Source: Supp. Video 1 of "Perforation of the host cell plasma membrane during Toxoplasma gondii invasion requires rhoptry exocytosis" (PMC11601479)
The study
The authors study how the parasite Toxoplasma gondii affects the plasma membrane of the cell it enters. They use patch clamp and fast two-colour fluorescence imaging, with normal parasites and with parasites depleted of invasion-related proteins.

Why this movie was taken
It introduces the imaging assay. The host cells are human foreskin fibroblasts loaded with the calcium indicator Fluo-4 (green, brighter when calcium rises). The parasites, probably wild-type RH strain, were labelled before the experiment with a fluorescent antibody to the surface protein SAG1 (red), used to identify and follow invading parasites. The single panel is a merge of both channels, taken by widefield microscopy at 35–36 °C in calcium-containing medium. Frames are about 0.08 s apart, for about 24 s by the printed clock (hr:min:sec.ms). Scale bar 2 µm.

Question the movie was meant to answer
Does the host cell's calcium signal change while parasites interact with it, and if so, where and when relative to what each parasite does?

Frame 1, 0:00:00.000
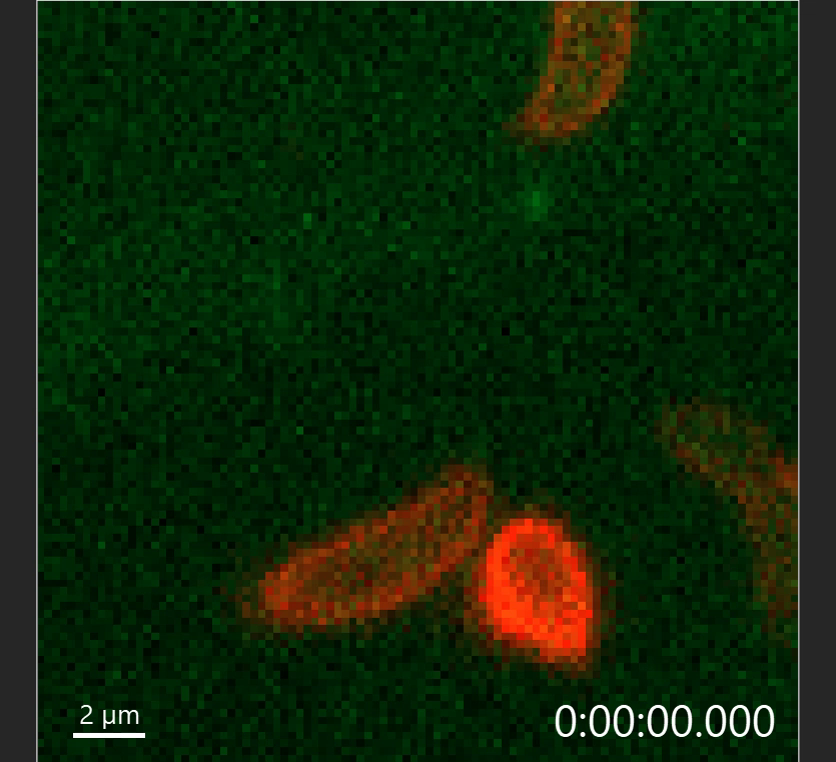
A fibroblast is sharing the field with several *Toxoplasma* tachyzoites, and its calcium is apparently at rest. In this and other cell types, cytosolic calcium is kept near 100 nM against a millimolar level outside, so even a brief membrane breach would let calcium in and brighten Fluo-4 at that spot. Here the dim resting Fluo-4 covers only part of the field and ends at a margin: the parasite near the upper edge lies over the cell, whereas the elongated one, its bright neighbour and the faint one lie beyond it. No hot spot sits beside any parasite; one faint speck close to the margin is of unclear significance.

From other work, a tachyzoite glides on its actin–myosin motor, attaches by its apical end, and secretes micronemes and then rhoptries. Rhoptry discharge is thought to briefly perforate the host membrane and delivers the RON proteins that anchor the moving junction, through which the parasite pulls itself in within tens of seconds. The experiment asks whether calcium marks any of these steps.

SAG1 antibody outlines the parasite surfaces, as expected for a coat protein. One parasite is elongated, about 7 µm, the usual crescent proportions. Its neighbour is shorter and far brighter, probably tilted or more heavily labelled. No parasite shows the constriction of a moving junction, so none is visibly entering, although one still frame cannot separate attached parasites from gliding ones.

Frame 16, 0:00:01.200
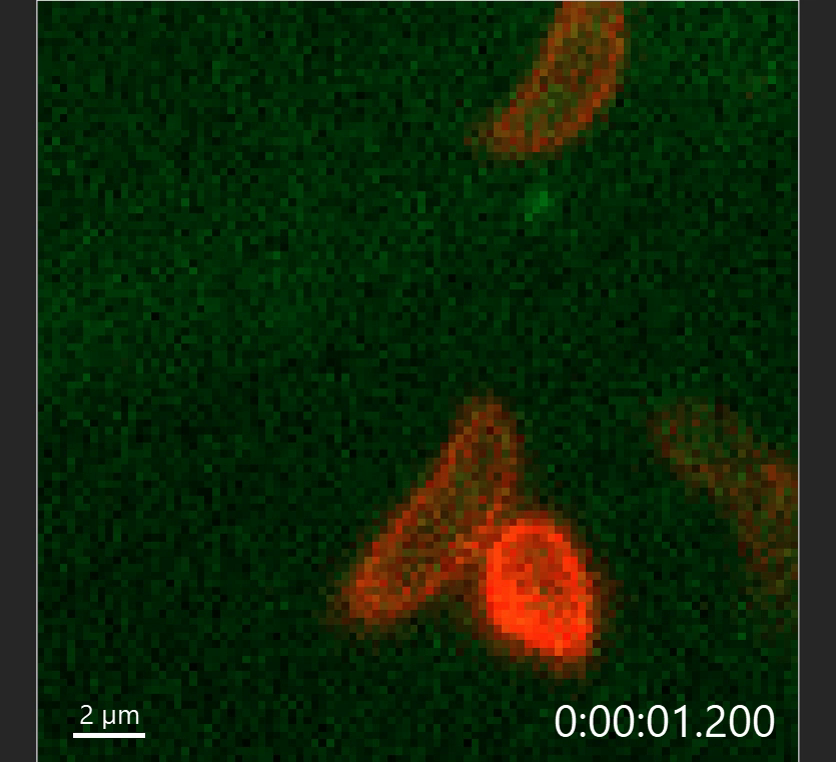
Two tachyzoites are now clearly moving, and the fibroblast's calcium does not visibly respond. The elongated parasite advances about 2 µm in 1.2 s, sliding past its bright neighbour while its body turns along a curved path. Its tail follows its front, so it is travelling rather than pivoting on a fixed attachment. That speed and arc fit active gliding: from other work, myosin A drives actin-coupled adhesins such as MIC2 rearward, and curved paths are typical of this chiral, crescent-shaped cell. The parasite near the upper edge also advances, about 1 µm at its visible tip, while bending. The bright parasite barely moves, so drift of the whole field cannot explain this.

Neither mover shows a constriction. The elongated parasite is gliding beside the fibroblast, probably on the substrate, with its front still about 4 µm short of the edge of the Fluo-4-loaded cell, so calcium silence along its path says nothing about host contact. The upper parasite does move over the loaded cell, and Fluo-4 stays low there, suggesting that its gliding contact alone causes no detectable breach. The faint speck stays put, so it does not travel with a parasite.

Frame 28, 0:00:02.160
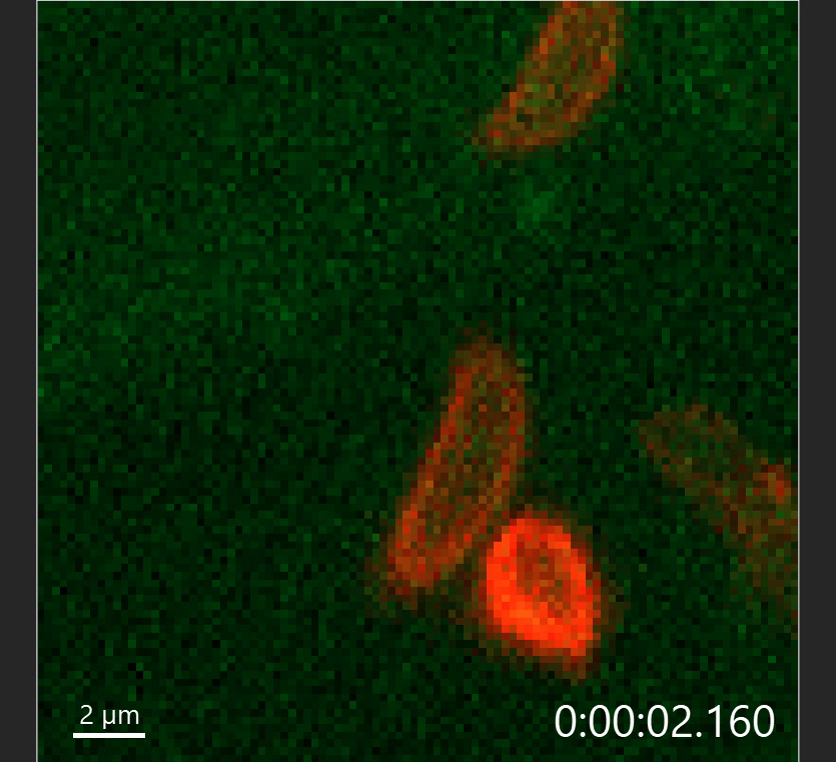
The elongated tachyzoite keeps gliding at a nearly constant rate, about 1.6 µm/s at its centre, toward the fibroblast's edge, and the host's calcium does not respond. Its front advances about 1.8 µm in just under a second and its tail follows, while the body axis swings a further 10–15° in the same direction. Steady progress along one arc fits circular gliding, in which the actomyosin motor moves adhesins rearward along a curved cell. The parasite keeps sliding along its bright neighbour without slowing, so that contact is probably incidental. Its front is still roughly 2.5 µm outside the loaded cell, so no host response would be expected yet.

The parasite near the upper edge, which does lie over the fibroblast, has stopped advancing: its tip holds position while its bend relaxes slightly. It may be pausing between motility bouts, or its front may have attached; no constriction favours entry yet. The bright parasite stays put, but its SAG1 rim becomes clearer around a dimmer centre, probably a slight tilt or focus change.

Fluo-4 shows no lasting rise beside the upper parasite, and the isolated speck only flickers, so its pause does not coincide with a detectable breach.

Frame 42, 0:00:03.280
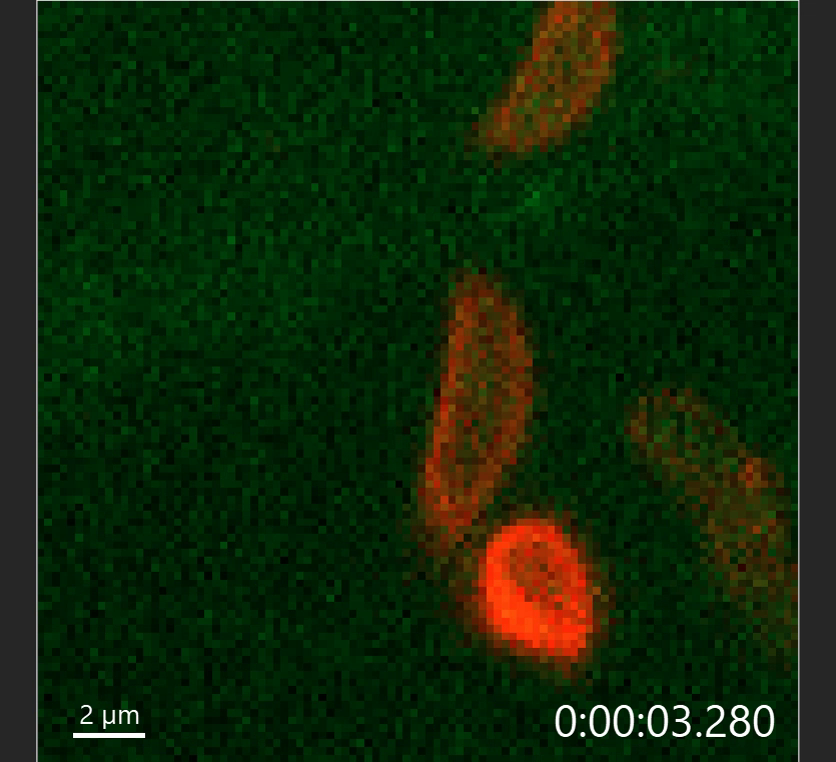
The elongated tachyzoite is still gliding, at about 1.5 µm/s, and its front has closed to within about 1 µm of the fibroblast's edge; the host's calcium stays quiet. Its front and tail keep advancing together, while its axis turns roughly another 13° the same way and its rear slips past the bright neighbour. Its length and outline are preserved, which fits travel over the substrate rather than entry through a moving junction. Because it has not yet clearly reached the loaded cell, the quiet Fluo-4 beside it does not test whether contact breaches the host.

The parasite near the upper edge, over the fibroblast, keeps its tip in place, extending its pause to over two seconds with no constriction. The faint parasite to the side swings its body by about 0.6 µm around a nearly stationary visible end. That end may be loosely attached, but its blurred outline leaves tilting possible, and it lies outside the loaded cell.

Fluo-4 stays low beside the paused tip, so if that parasite is attached, attachment has not yet brought a calcium signal.

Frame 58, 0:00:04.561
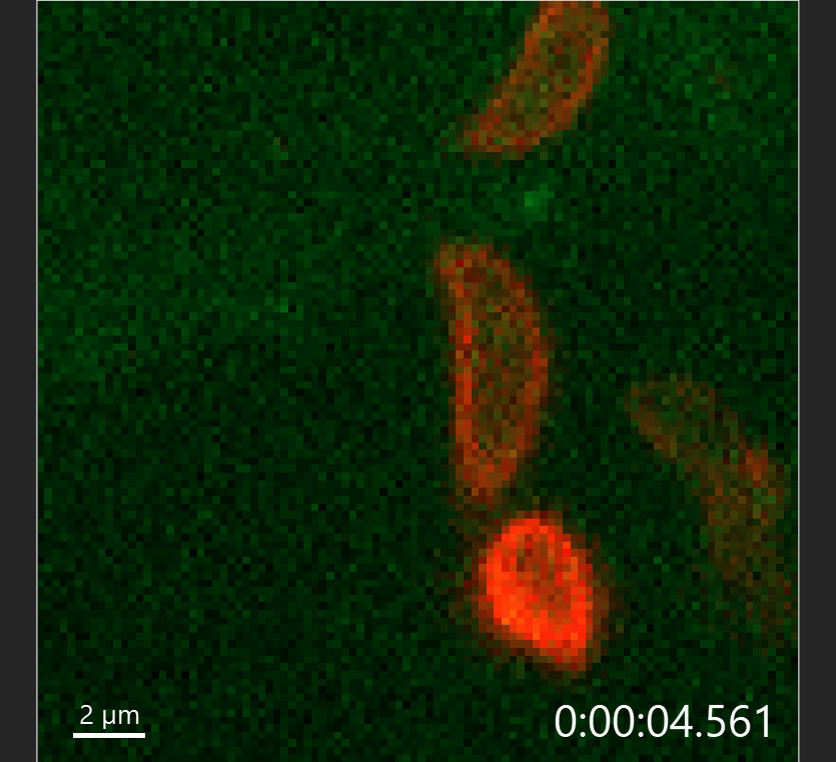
The elongated tachyzoite reaches the fibroblast's edge, slows and turns more tightly, while the host's calcium remains quiet. Its front meets the margin of the loaded cell at about 4 s, and the body's speed falls from about 1.5 to 0.9 µm/s; the front advances only about 1 µm in 1.3 s, mostly in the first half of the interval. Its rear keeps coming up behind and the axis swings about another 10°. The body is now more clearly crescent-shaped, with the front hooked toward the inside of the turn. The slowing and hooking coincide with arrival at the host, so the apical end is probably probing or gripping the cell's edge, although the end of a gliding bout would look similar; with no constriction, entry has not visibly begun. First contact with the margin brings no immediate calcium rise.

The parasite near the upper edge creeps forward about 0.4 µm, so its halt was probably a pause rather than firm attachment. The faint parasite bends around its nearly stationary end; its narrower middle comes and goes, so it is not evidence of a moving junction.

The isolated Fluo-4 speck is slightly clearer, but it lies more than 1 µm from either nearby parasite and has been there since the start, so it cannot be assigned to a breach by either.

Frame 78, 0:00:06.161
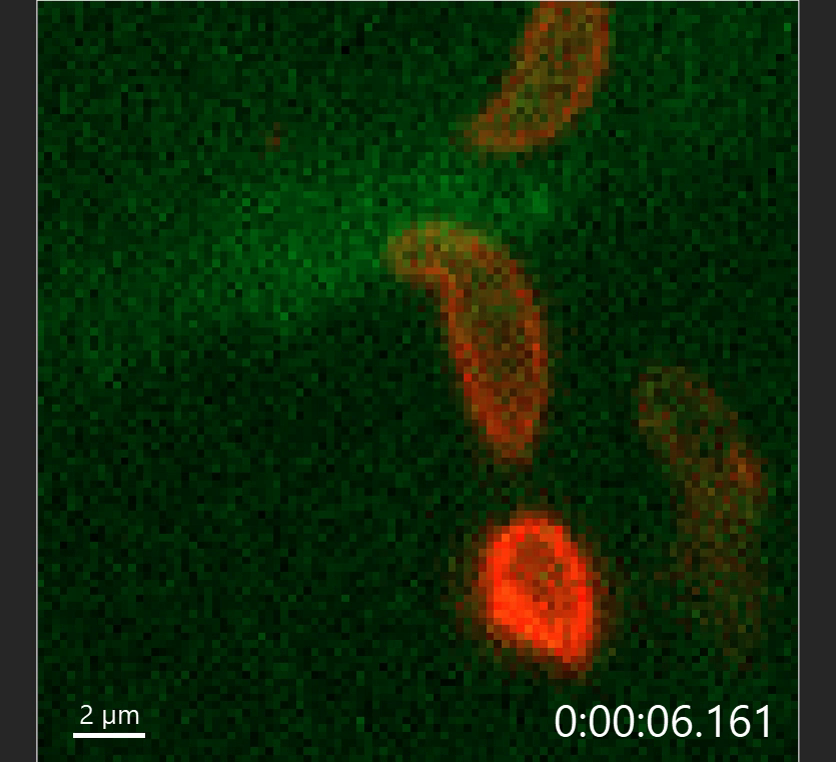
The fibroblast's calcium has now risen abruptly around the hooked front of the elongated tachyzoite, the first clear response. Fluo-4 was at baseline at 6.00 s, barely raised at 6.08 s and strongly raised at 6.16 s, in a diffuse band reaching about 6 µm ahead of that front and 3 µm behind it along the cell's edge. Before this, the front pushed about 1.4 µm into the turn and bent more sharply while the rear followed, so the parasite was still advancing when the calcium rose. The front is then about 1 µm inside the fibroblast's margin, having reached it about two seconds earlier.

This order fits a brief breach at the apical end, probably linked to rhoptry discharge, with calcium entering and spreading through the cytosol. In other work such transients reflect calcium from outside and depend on rhoptry exocytosis (PMC12549902). Diffusion could cover that distance in the time available; store release is not excluded by this movie alone. The upper parasite lies near the band too, but its tip barely moved.

The narrow hook formed gradually before the rise and reflects bending; it is not yet evidence of a moving junction. The band stops sharply at the margin already visible at rest, with no rise beyond it, so the parasite's earlier glide lay outside this cell.

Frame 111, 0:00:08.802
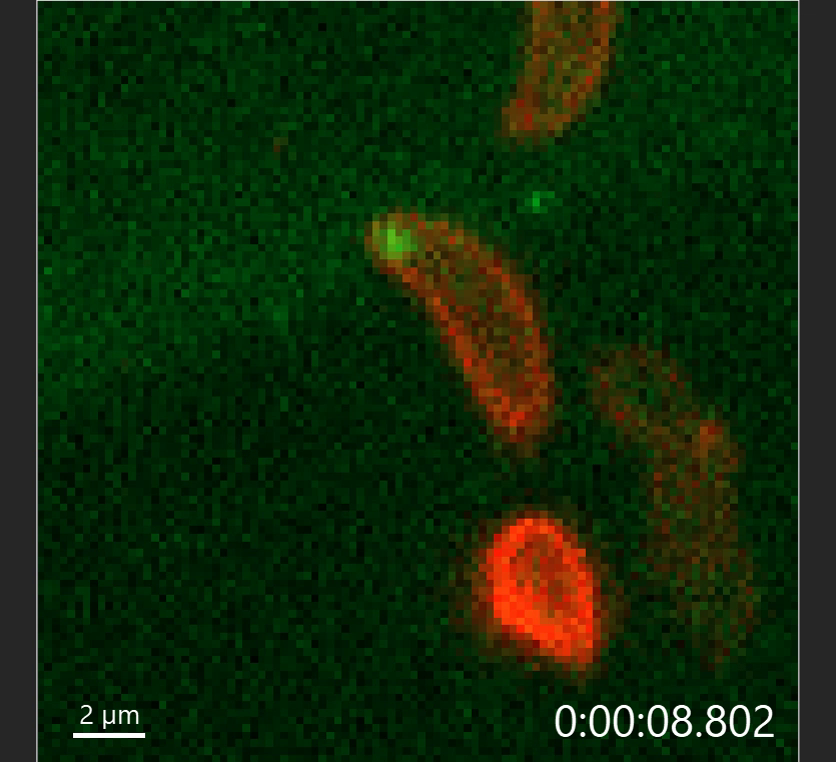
The fibroblast is clearing its calcium transient while a second, compact Fluo-4 signal builds at the elongated parasite's front. The diffuse rise is greatest near 6.2–6.4 s, by when it extends about 10 µm along the fibroblast's margin, and then decays: half is left at 7.5 s and about a third at 8.8 s. This fits a brief influx diluted by diffusion and removed by buffers and pumps, rather than a large, continuing leak.

The spot, under 1 µm wide, emerges around 6.4–6.5 s, peaks near 7.9 s and then weakens somewhat. It grows as the cytosolic signal falls, so it is not simply a remnant of it. Its centre lies about 0.7 µm inside the SAG1 outline of the tip. It may be dye inside the parasite's apex, dye trapped in a small membrane pocket, or calcium confined in host cytoplasm above or below the apex; widefield overlap cannot separate these.

The parasite's front advances only about 0.6 µm, mostly before 7.5 s, and its body straightens. That suggests apical attachment, with no convincing moving-junction constriction. The upper parasite draws back about 1 µm without a spot, making it a less likely source.

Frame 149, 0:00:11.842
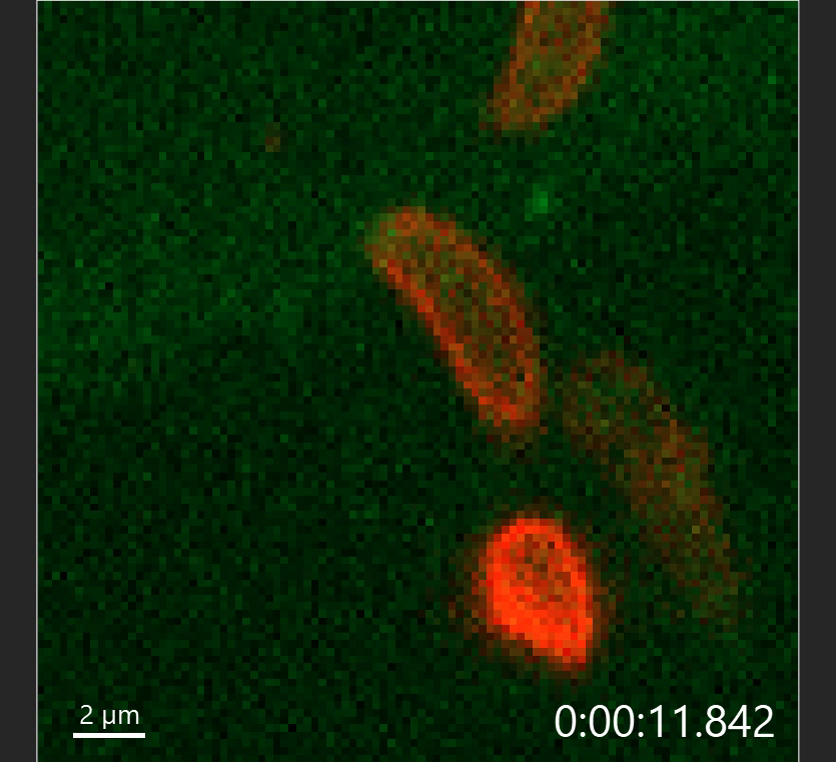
The compact Fluo-4 signal at the elongated parasite's front is now dying away, and the fibroblast has had no second calcium surge. The spot is at about half its peak at 9.8 s, a third by 10.3 s, and has almost merged with its surroundings by 11.8 s. The cytosolic rise declines smoothly over the same seconds, to less than a tenth of its peak. The local signal therefore peaked and decayed about two seconds behind the cytosolic transient rather than persisting on its own. It may reflect calcium slowly cleared from a confined space at the apex, with any breach now closed. Loss of indicator or a focus shift could also dim it; a stable pocket of calcium-saturated dye now seems less likely.

The front stays within a few tenths of a micrometre of its position while the rear draws up by about 0.3 µm and the body straightens. This strengthens the case for apical attachment, but the small shortening could be tilt. The front looks rounder, with no moving-junction constriction, so entry is not yet demonstrated. The faint parasite flexes and straightens, but beyond the loaded cell, where no host response would show.

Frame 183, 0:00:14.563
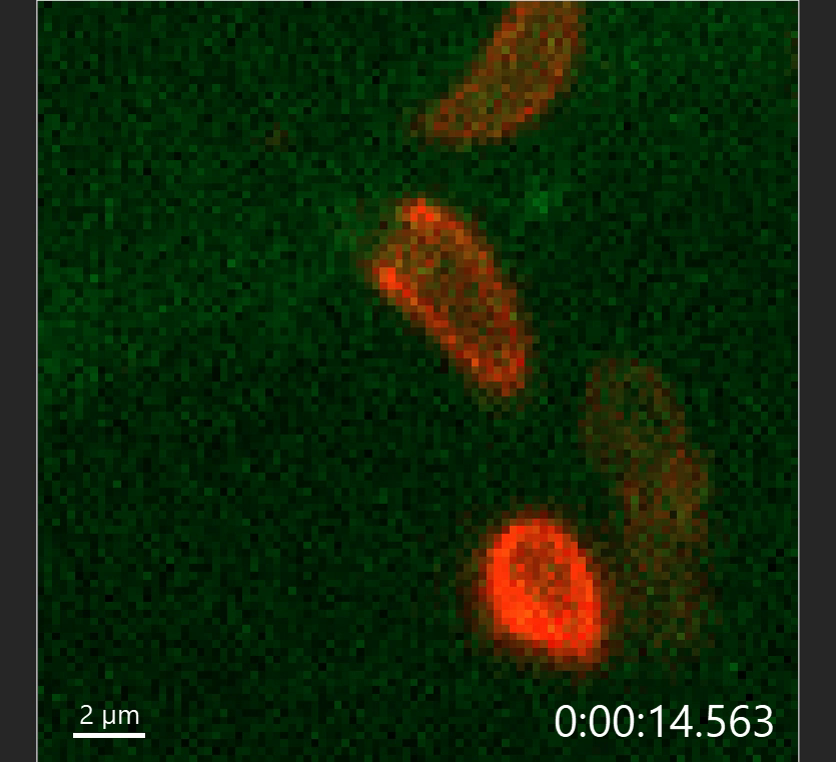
The elongated tachyzoite is now probably entering the fibroblast, about six seconds after the calcium transient began. From about 12.3 s its front loses SAG1 label, and by 14.1 s the labelled coat ends bluntly between two bright points about 2 µm apart, with a faint, SAG1-poor cap bulging beyond them into the host. The rear advances roughly 1.2 µm while this edge hardly moves forward, so the labelled body shortens to about 5 µm. The paired points sit at and just inside the fibroblast's margin, so the parasite is probably entering through the side of the cell.

In other work, surface antibodies are stripped as the parasite passes the moving junction. The paired points may therefore be label piling up at that ring, seen side-on. Tilt or antibody capping could mimic part of this, and there is no marked waist.

Fluo-4 shows no second surge, so this early entry proceeds without a detectable large breach. The weak cap signal could be host cytoplasm around the apex or dye inside the parasite. The upper parasite's tip swings forward about 2 µm over the fibroblast without a calcium response; the faint one sweeps its far end outside the cell.

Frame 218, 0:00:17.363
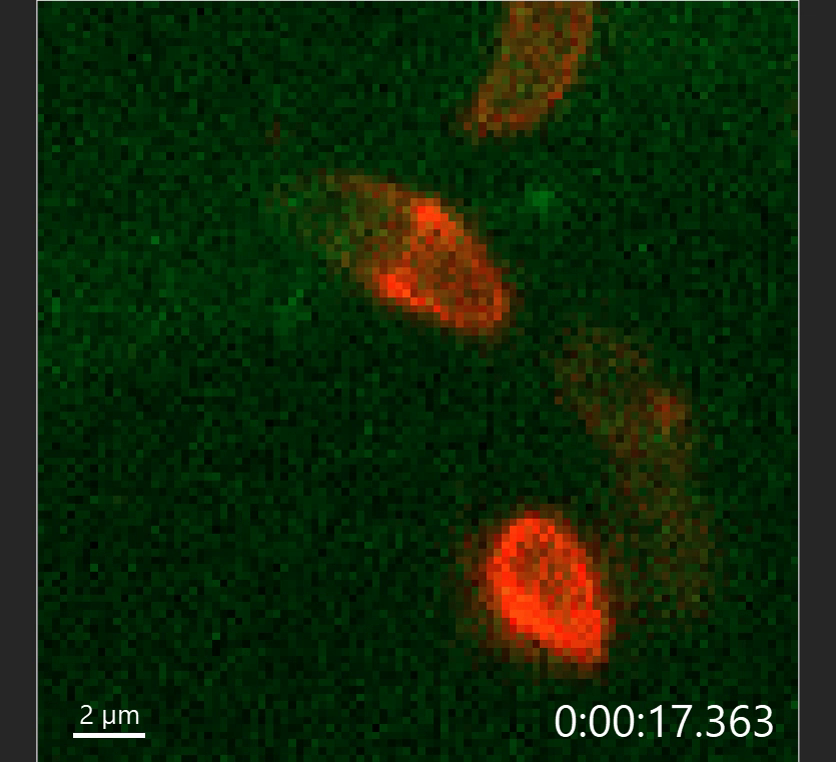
The elongated tachyzoite is now driving itself into the fibroblast, and the case for true entry is much stronger. The two bright SAG1 accumulations stay nearly fixed, within about 0.4 µm, while the rear advances roughly 1.8 µm through the interval. The labelled part behind them shortens from about 5 to 3.2 µm. From about 15.5 s the faint front lengthens quickly, reaching nearly 4 µm beyond them, so label loss ahead matches body passing a stationary boundary. Tilt or capping alone would not readily explain this.

The boundary is probably the moving junction, anchored to the host while the parasite's actomyosin motor pulls the body through and antibody is stripped and piles up. Faint label on the front suggests stripping is incomplete. The body also swings about 15°, and there is still no clear waist.

Fluo-4 shows no second surge, so roughly half the body enters without a detectable large leak. The upper parasite's tip retracts over the fibroblast without a calcium response. The faint one, outside the loaded cell, shifts and its SAG1 patch, seen since the start, becomes clear again at its bend after dimming.

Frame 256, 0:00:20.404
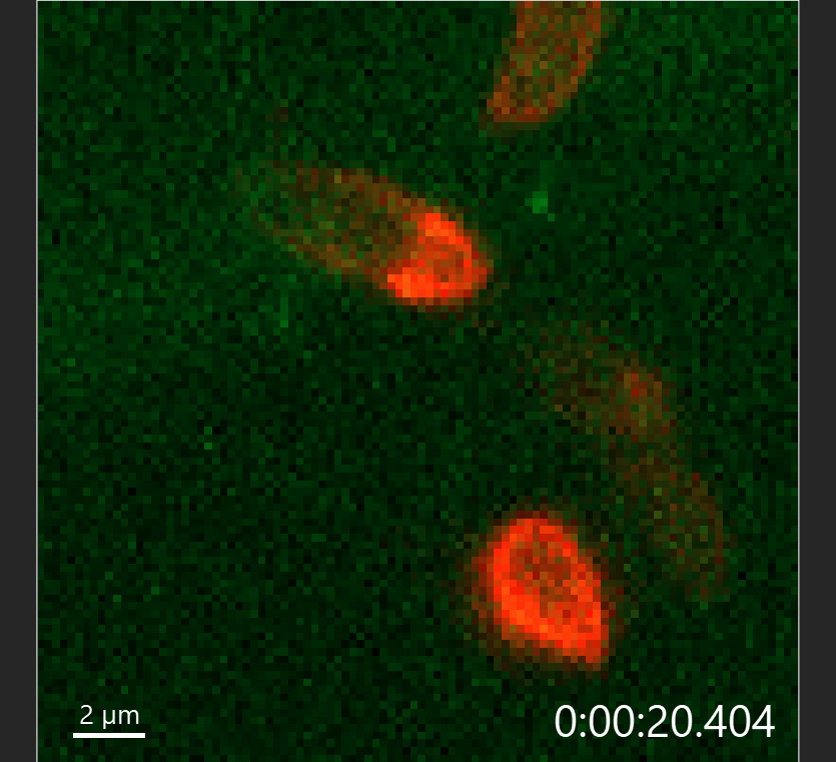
The elongated tachyzoite keeps pushing into the fibroblast, now with roughly 70% of its length past the presumed moving junction. The two SAG1 accumulations shift only about 0.4–0.6 µm and draw slightly closer together, while the labelled part behind them shortens from about 3.2 to 2.1 µm and the faint front lengthens from about 4 to 5.3 µm. Because total length is nearly preserved, this is transfer of the body across a boundary, not shrinkage or tilt. The pace has slowed to about 0.4 µm/s, perhaps because less of the body remains outside to move.

The remaining external coat grows brighter, probably as antibody-bound SAG1 is swept rearward and concentrates on a smaller surface. The faint rim ahead fits incomplete stripping. The body swings roughly another 10°, and there is still no marked waist.

Fluo-4 shows no second surge, so any seal around the parasite appears tight at this sensitivity. The upper parasite draws back slightly over the fibroblast without a calcium response; the faint one unbends beyond the cell's edge.

